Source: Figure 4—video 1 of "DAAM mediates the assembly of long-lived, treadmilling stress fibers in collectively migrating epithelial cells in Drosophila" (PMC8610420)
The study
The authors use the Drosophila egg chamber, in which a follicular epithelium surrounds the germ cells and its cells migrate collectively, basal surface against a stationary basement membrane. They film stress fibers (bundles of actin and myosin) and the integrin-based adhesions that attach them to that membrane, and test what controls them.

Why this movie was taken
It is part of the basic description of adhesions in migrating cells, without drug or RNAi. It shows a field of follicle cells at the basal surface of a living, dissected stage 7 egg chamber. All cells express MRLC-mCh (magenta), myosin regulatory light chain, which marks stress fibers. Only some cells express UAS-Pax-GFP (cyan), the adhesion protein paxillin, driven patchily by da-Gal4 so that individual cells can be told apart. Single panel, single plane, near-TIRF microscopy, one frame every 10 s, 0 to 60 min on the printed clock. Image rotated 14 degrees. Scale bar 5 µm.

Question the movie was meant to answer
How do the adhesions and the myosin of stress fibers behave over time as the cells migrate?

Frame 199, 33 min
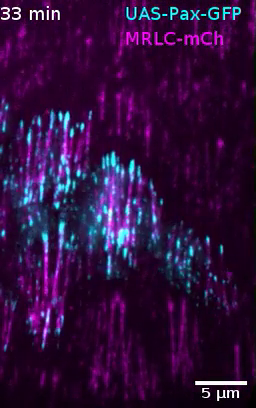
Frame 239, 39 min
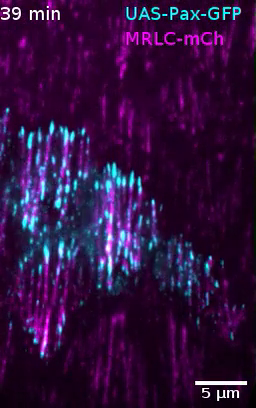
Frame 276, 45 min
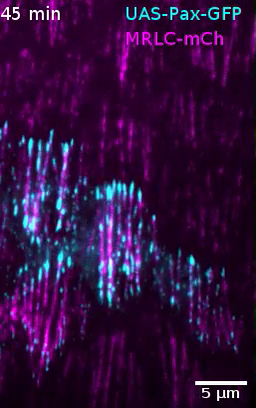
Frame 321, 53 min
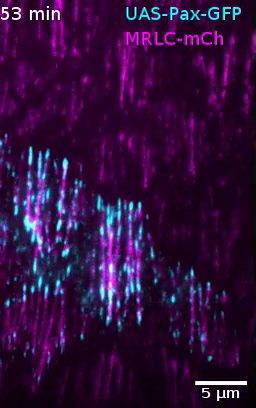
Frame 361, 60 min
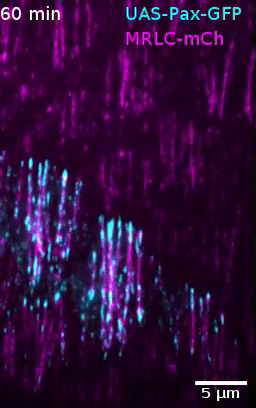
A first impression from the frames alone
A single abrupt myosin surge leaves anchored streaks behind. Seen: MRLC on this flank roughly doubles within about a minute at 45-46 min and has mostly fallen by 50 min, while two paxillin adhesions about 3.5 µm apart brighten by 47 min and persist with MRLC between them. No comparable surge is recorded elsewhere in the hour. Established: basal myosin pulses are described in later-stage follicle cells. Inference: an isolated early pulse may mature weak flank contacts into an anchored fiber; spread of the flank into the near-TIRF layer is the main alternative.

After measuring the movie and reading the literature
Myosin burst as a cell makes new anchors
Once, along the side of a crawling fly egg-chamber cell, myosin flared up roughly threefold for a few minutes and then faded while new anchors to the underlying membrane appeared and stayed; this fits a way of building contractile fibers already described in cultured cells and suggested by the source authors, but what caused what was not tested.

Untested first: no membrane label, cell outline or perturbation exists here, so approach to the focal layer, ownership of the flank and cause cannot be settled from these files.

Follicle cells crawl across a basement membrane on stress fibers, bundles of actin and myosin pinned down by integrin adhesions. The first reader saw a sudden myosin flare on the side of one labelled cell, followed by two lasting adhesions. The flare is real. MRLC in the flank rose from 44 to 158 display units between frames 266 and 280 and fell to 74 by frames 300-312. Of all local two-minute rises after the first 2.5 minutes, it is the largest by more than twofold. Saturation, repeated frames and a field-wide focus change do not explain it. Two paxillin sites about 3.5 µm apart became bright, reached half height 40-60 s after MRLC, and outlasted the flare.

It stands out in size, but the full sequence is one event. Of three myosin patches I examined, one (this one) gained adhesions at both ends and then decayed; one gained an adhesion at one end; one gained none. Paxillin did rise near 27 of the 30 strongest surges, though moving fibers carry both labels and the main event adds almost nothing to that result. The rest of the cell brightened slightly at the same time, while an unlabelled neighbouring area did not. In the same strip an adhesion had just slid away; I infer that a neighbour's rear left and this cell's side spread into the gap.

My reading, at about 60%, is that new fibers were born on newly gained substrate with a local myosin burst. Simple spreading into the thin illuminated layer surely contributes. Alone it does not easily explain why myosin rose above the average of the cell's other fibers and then halved while the adhesions stayed, although bright bundles in another cell come close to that peak. Causation is not shown: one adhesion and the myosin start together, and in the right-hand cell paxillin may come first.

The source paper already reports that fibers appear by rapid MRLC coalescence, plots adhesion and myosin rising in synchrony, and proposes local myosin pulses near the leading edge. In cultured cells, productive myosin pulses that enlarge adhesions and leave cortical stress fibers are established. One paper found no basal pulses in rotating stage 7 controls. Paxillin overexpression raises later-stage pulsing and might exaggerate this one. What is left as new is one in vivo example of a known kind.

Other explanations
1. Spread or approach of the flank into the near-TIRF layer alone (about 25%; very likely a contributor). For: the area was dark before; no membrane label. Against: MRLC exceeds the box averages of fibers in the same cell (peak 158 against about 85-115) and then halves while paxillin stays; an older adhesion was already in focus there; no whole-field change. Weakness of that argument: bright bundles in the middle Pax cell reach 139-142 with the scan's smoothing, so the peak is not far above what fibers can show. Pax-GFP haze was clipped to zero and cannot test approach.
2. A cell-wide contraction pulse strongest at the flank (about 10%, compatible with the main reading). For: synchronous 12-27% rises elsewhere in the cell. Against: the flank rises far more; fiber movement and stray light may explain part.
3. The flank belongs to the Pax cell at the left edge (about 15%, a question of ownership that cuts across the others). For: that cell had fibers there earlier. Against: MRLC is continuous with the lower-left cell's fan, and the streaks join its fan afterwards. No outline settles it.
4. Display, focus, bleaching or splice (under 3%): neighbouring area flat, saturation negligible.

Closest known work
Nearest: PMC7877910 (opened; Lehtimäki 2021). In U2OS cells NMIIA pulses at the ventral cortex condense actin into cortical stress fibers and enlarge new or existing paxillin adhesions; most pulses are 'non-productive', persistent ones 'productive'. Same: pulse, adhesions growing at the ends, surviving bundles. Differs: cultured single cells, mainly under the nucleus. 
PMC8610420 (source, opened): coalescence and synchrony reported, pulse proposed; this event not shown. 
PMC5720821 (opened): says MRLC pulses were absent in rotating control stage 7 cells and present in static fat2 mutants. Differs: basal pulses followed with cell area, so a local burst could be missed. 
PMC5399299 (opened): basal myosin oscillation at stages 9-10, raised by paxillin overexpression; these cells overexpress Pax-GFP. 
PMC4759631 (opened): basal oscillations; the one passage found concerned S6 and S10 movies. 
Left as new: one in vivo example at stage 7, at a flank, with several streaks left together.

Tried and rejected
Artefact checks: repeated frames, frame-difference jumps, saturation, unlabelled neighbour as focus control: none explains it. Pax-GFP haze as an approach proxy: clipped to zero, no information. Inward MRLC wave: half-rise times differ by a few frames across columns with no clean gradient, rejected. Onset order as proof of cause: MRLC and lower adhesion start together; in the right-hand cell paxillin may lead. Same scan in other movies, with the main event as positive control: strongest rises were 4-12 SD of each movie, mostly persistent gains. 'Above mature fiber level' as a general claim: dropped, because other bundles reach 139-142 on the same smoothing.

